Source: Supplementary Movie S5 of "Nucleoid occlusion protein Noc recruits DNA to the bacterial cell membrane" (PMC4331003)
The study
Noc binds specific DNA sequences (Noc-binding sites, NBSs) scattered around the chromosome and helps prevent cell division over the nucleoid. The authors investigate how it acts, using living bacteria with altered Noc or altered Noc levels.

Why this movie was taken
It follows a multi-copy plasmid (pDWA117) carrying eight NBSs and a tetO array of about 2.2 kb. TetR-mCherry, made from a xylose-inducible promoter, binds the array and so reports where the plasmid DNA is. The only copy of noc is under an IPTG-inducible promoter (strain DWA429); here the cells had 1 mM IPTG for 2 hours, so Noc is being made. A companion movie shows the same strain without IPTG. Top: phase contrast. Bottom: TetR-mCherry, shown in grey, by epifluorescence (not TIRF). No membrane or DNA stain is shown. One image every 10 s for 60 s (7 frames), with the time printed in the frames. Scale bar 5 µm.

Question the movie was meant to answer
Where in the cells is the plasmid DNA when Noc is made, and does its position change over a minute?

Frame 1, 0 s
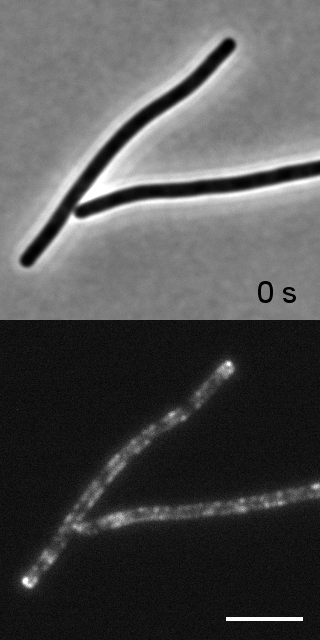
The system is a set of *B. subtilis* cells carrying many copies of a plasmid that Noc can recognise. Noc is a ParB-like protein that loads onto DNA at its NBSs and spreads from there. Other work shows that an amphipathic helix at its N-terminus holds these Noc-DNA complexes against the membrane, which probably hinders assembly of the division machinery over the nucleoid. The experiment isolates this tethering: eight NBSs give Noc a landing platform on a small DNA molecule, and TetR-mCherry on the tetO array reports where that DNA goes.

After two hours of Noc induction, much of the plasmid DNA lies at the cell periphery. TetR-mCherry forms uneven patches along both sides of the rods, in places as paired tracks with a dimmer core. It also concentrates at both poles of the steeper rod, as a crescent lining the lower pole and a more filled cap at the upper one. Membrane tethering by Noc would produce this pattern, but high-copy plasmids without Noc also collect at poles because nucleoids displace them (in *E. coli*, PMC3902917), so the no-IPTG companion is the needed control. Diffuse signal between patches may be unbound TetR-mCherry or out-of-focus plasmid.

The rods are long, about 20 µm for the one fully in view, without obvious constrictions. Noc is probably blocking division, since a multi-copy NBS plasmid causes a severe Noc-dependent division defect (PMC4726725), though without a membrane stain, septate chains remain possible. Whether the patches stay put awaits later frames.

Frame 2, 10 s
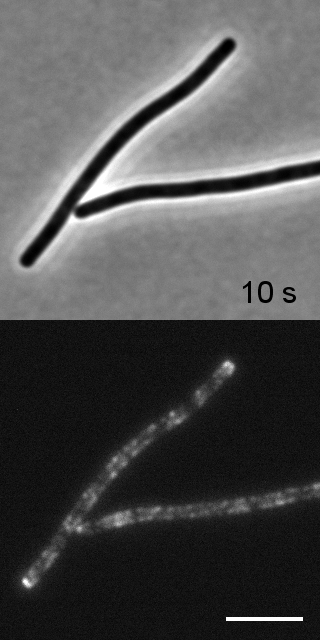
The plasmid complexes rearrange within ten seconds while keeping much the same overall distribution. TetR-mCherry patches along the steeper rod partly regroup into different foci, and a dim gap opens in its lower half where paired tracks ran before. Near its upper end, the signal between the polar cap and the next patch thins. Much of the signal still lies along the cell edges; both poles of this rod, with the crescent at the lower one, and the bright cluster near the visible end of its neighbour stay enriched.

The same phase-contrast image accompanies each fluorescence frame, so it cannot show whether the cells moved. The TetR-mCherry outlines of both rods stay in register, however, so the DNA is shifting inside the cells. This fits a mobile tether: Noc associates with the membrane only transiently in vivo (reviewed in PMC8429893), so complexes probably slide along it or detach and rebind. Plasmids moving freely around the nucleoid could look similar. Some foci seem to survive the ten seconds, but most cannot be matched one-to-one, and slight focus changes may add some differences.

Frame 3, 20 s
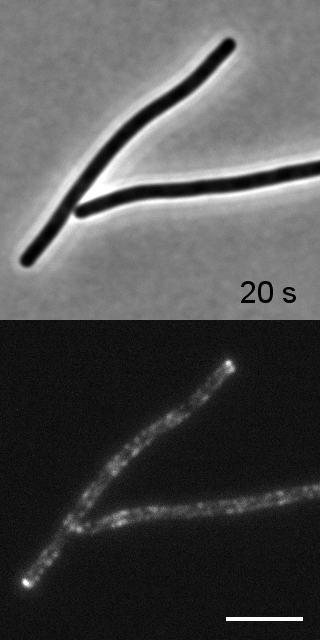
The plasmid complexes keep moving, but mostly locally: over these ten seconds their fine pattern changes while the larger domains persist. The cluster near the neighbour's visible end stays in place, yet its filled patch now resolves into two tracks along opposite sides of the cell. In the steeper rod, TetR-mCherry at the upper pole tightens from a broad cap into a bright tip spot and a weaker patch down one side, without the pole gaining or losing share of the rod's signal. The patch below it dims and becomes concentrated at one edge. The main patches along this rod remain near their previous positions, and the gap in its lower half persists.

This suggests plasmids shuffle within confined neighbourhoods rather than mixing along the rod. Repeated, brief membrane contacts through Noc may slow their travel, and the paired tracks support a peripheral location. Nucleoids excluding plasmids could also create lasting domains, however, and a small focus shift could sharpen the two edges. The lower pole stays enriched, and the outlines of both rods hold their place.

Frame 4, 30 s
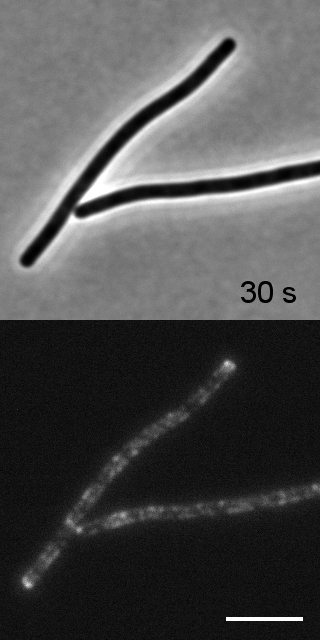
The plasmid pattern softens in both rods at once, so much of this change is probably a slight focus shift rather than plasmid leaving the membrane. In the neighbouring rod, the gap between the two tracks near its visible end fills in partly, though the centre remains a little dimmer than the sides and the cluster stays in the same place. Even a filled patch need not mean plasmid has left the membrane, because epifluorescence also collects signal from the upper and lower cell surfaces.

At both poles of the steeper rod, TetR-mCherry loosens from sharp spots into softer, dimmer caps, yet each pole keeps nearly the same share of the rod's signal, so plasmid has not drained away. Along the middle, bright patches give way to a more even mottling with a few foci at opposite edges, and stretches with a distinct pair of tracks become rarer. Plasmids may also be spreading over short distances between brief Noc-membrane contacts. Because the large domains persist through the change, they are more secure than any single track or focus. Nucleoid exclusion could hold the same domains.

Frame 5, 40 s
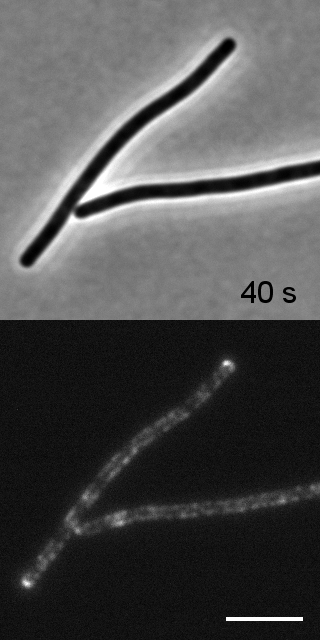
The plasmid pattern sharpens again in both rods together, so a return to better focus probably explains much of it. The same domains reappear. TetR-mCherry tightens at both poles of the steeper rod; at the upper tip a compact, bright spot continues as a weaker arm around one side of the curved end, with a clearly dimmer interior. This cap looked largely filled at 0 s, so plasmid there has probably moved toward the cell surface, where Noc could hold it. Recovery of sharp spots argues against bleaching as the cause of the earlier softening.

Along that rod's middle, the even mottling gives way to short paired tracks with a dimmer core and foci along one edge, again consistent with plasmid near the membrane. In the neighbour, the patch near the visible end condenses into a shorter cluster, brightest at one edge, without leaving its region. The dimmer stretches between domains also largely persist.

Local movement within lasting territories fits plasmids that Noc repeatedly tethers and releases. The poles probably collect DNA where no nucleoid competes for space, and a membrane tether could then line it against the pole wall. Nucleoid exclusion alone could still set these territories. The outlines of both rods hold their place.

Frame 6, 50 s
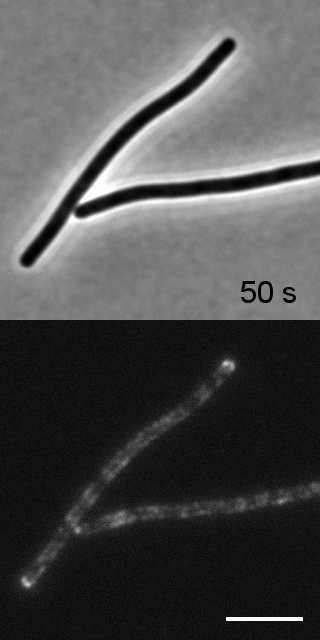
Plasmid at the upper pole continues to line the inside of the cell surface. TetR-mCherry was concentrated in a tip spot with one weak arm; the spot now dims and the arm brightens, so the signal makes a more even arc around the curved end with a dimmer centre. The lower pole shows its crescent clearly again, with a short streak running from it along one edge of the rod. Plasmids simply collecting in nucleoid-free space should tend to fill the cap, so rims at both poles favour membrane attachment through Noc, and nucleoid-free space alone does not fully explain polar enrichment. The rims are close to the resolution limit, however.

Along the upper half of this rod, the paired tracks blur into smoother signal, much as at 30 s, while the patch below the pole and the dimmer stretches around it persist. The neighbour's pattern softens too, and its cluster loosens in place, so slight defocus probably contributes. Complexes may still be moving locally between brief membrane contacts; an edge focus about 13.5 µm from the neighbour's visible end has nevertheless held its position since 0 s.

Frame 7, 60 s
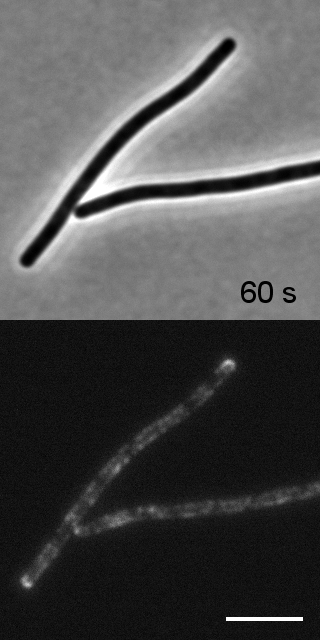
Plasmid remains lined up along the inner surface of the upper pole: the TetR-mCherry arc persists, now as a cleaner cap over the tip with a dimmer interior behind it. This strengthens the case for Noc holding DNA at the membrane, since plasmid merely excluded by the nucleoid should fill that space. The lower pole also keeps a crescent, brightest at one point with an arm up one side; its shape has varied, but signal has lined that pole from the start.

Along the steeper rod's upper half, the smooth signal resolves again into paired tracks around a dimmer core, with new foci along one edge farther down. The neighbour's cluster dims but stays put. Beyond it, some foci fade and others appear, while the long-lived focus at one edge remains.

Over the minute, the plasmid stays largely peripheral and enriched at the steeper rod's poles. Its fine pattern is only partly carried over from one frame to the next and little remains after 60 s, although the broad domains do. Noc probably provides many weak, renewable membrane contacts rather than a fixed anchor; showing that Noc causes this distribution still requires the no-IPTG companion.

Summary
Noc links DNA to the cell membrane: it loads at NBSs, spreads along the DNA and, from other work, binds membrane through an N-terminal amphipathic helix. With CTP, purified Noc also recruits an NBS plasmid to liposomes (PMC8429893). Here the DNA is a multi-copy plasmid, marked by TetR-mCherry. From 0 s, plasmid lies in patches and paired tracks along the sides of the rods and is concentrated at both poles of the fully visible rod. The lower pole is lined by a crescent from the start; the upper cap, largely filled at 0 s, becomes an arc by 40 s and stays one. Each pole keeps a nearly constant share of the rod's signal. The fine pattern is partly remade between frames, while broader domains and dim stretches largely persist. The neighbour's cluster shows two tracks at 20 s and less distinctly afterwards, without leaving its region. Both rods soften at 30 and 50 s and sharpen at 40 s together, so small focus shifts probably explain part of the change. Signal falls by about 40%, probably by bleaching. Many weak, renewable Noc-membrane contacts would explain DNA that is peripheral yet mobile.

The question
With Noc being made, much of the plasmid lies near the cell periphery, and its position changes over the minute, mainly within local neighbourhoods. In the companion without IPTG, TetR-mCherry instead forms blobs that span the cell width. Distinct signal on both sides of a dimmer core occupies about 40% of the fully visible rod here in most frames, but usually under 10% of each of the three wholly visible companion cells, and their poles lack the sustained crescents. This supports Noc, rather than nucleoid exclusion alone, as the cause of the peripheral pattern, though only a few cells are compared and they differ in length. The companion's fine pattern changes at a similar pace, so the movies do not show that Noc slows the plasmid. Epifluorescence without a membrane marker cannot prove membrane contact, and ten-second intervals prevent tracking most complexes. The phase panel is one image repeated throughout, so it says nothing about growth or division during the minute; the fluorescent outlines show no large movement.

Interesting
Polar enrichment is uneven. Both ends of one rod stay bright, while the neighbour's visible end has only a small, weaker spot, with its main cluster about 3 µm inward. Pole age, nucleoid position or lipid composition could matter. The difference is clear, but rests on three poles, one touching the other rod; count many, with DNA staining and cardiolipin-deficient mutants.

Dim stretches outlast most foci around them, including one about 4 µm from the fully visible rod's upper pole. One edge focus in the neighbour also lasts the whole minute, about 13.5 µm from its visible end. Nucleoids, gaps between them, or hidden septa may limit plasmid exchange between territories. I am confident these features persist and unsure why; DNA and membrane stains, plus photobleaching one domain, would test this.

The fully visible rod is about 20 µm long without an obvious constriction, whereas the wholly visible companion cells are about 5 to 10 µm. Noc on a multi-copy NBS plasmid is known to cause a severe division defect (PMC4726725), so division is probably inhibited here, but a chain with unseen septa remains possible. I have moderate confidence; compare septum spacing and FtsZ rings with and without IPTG, and with plasmids lacking NBSs.

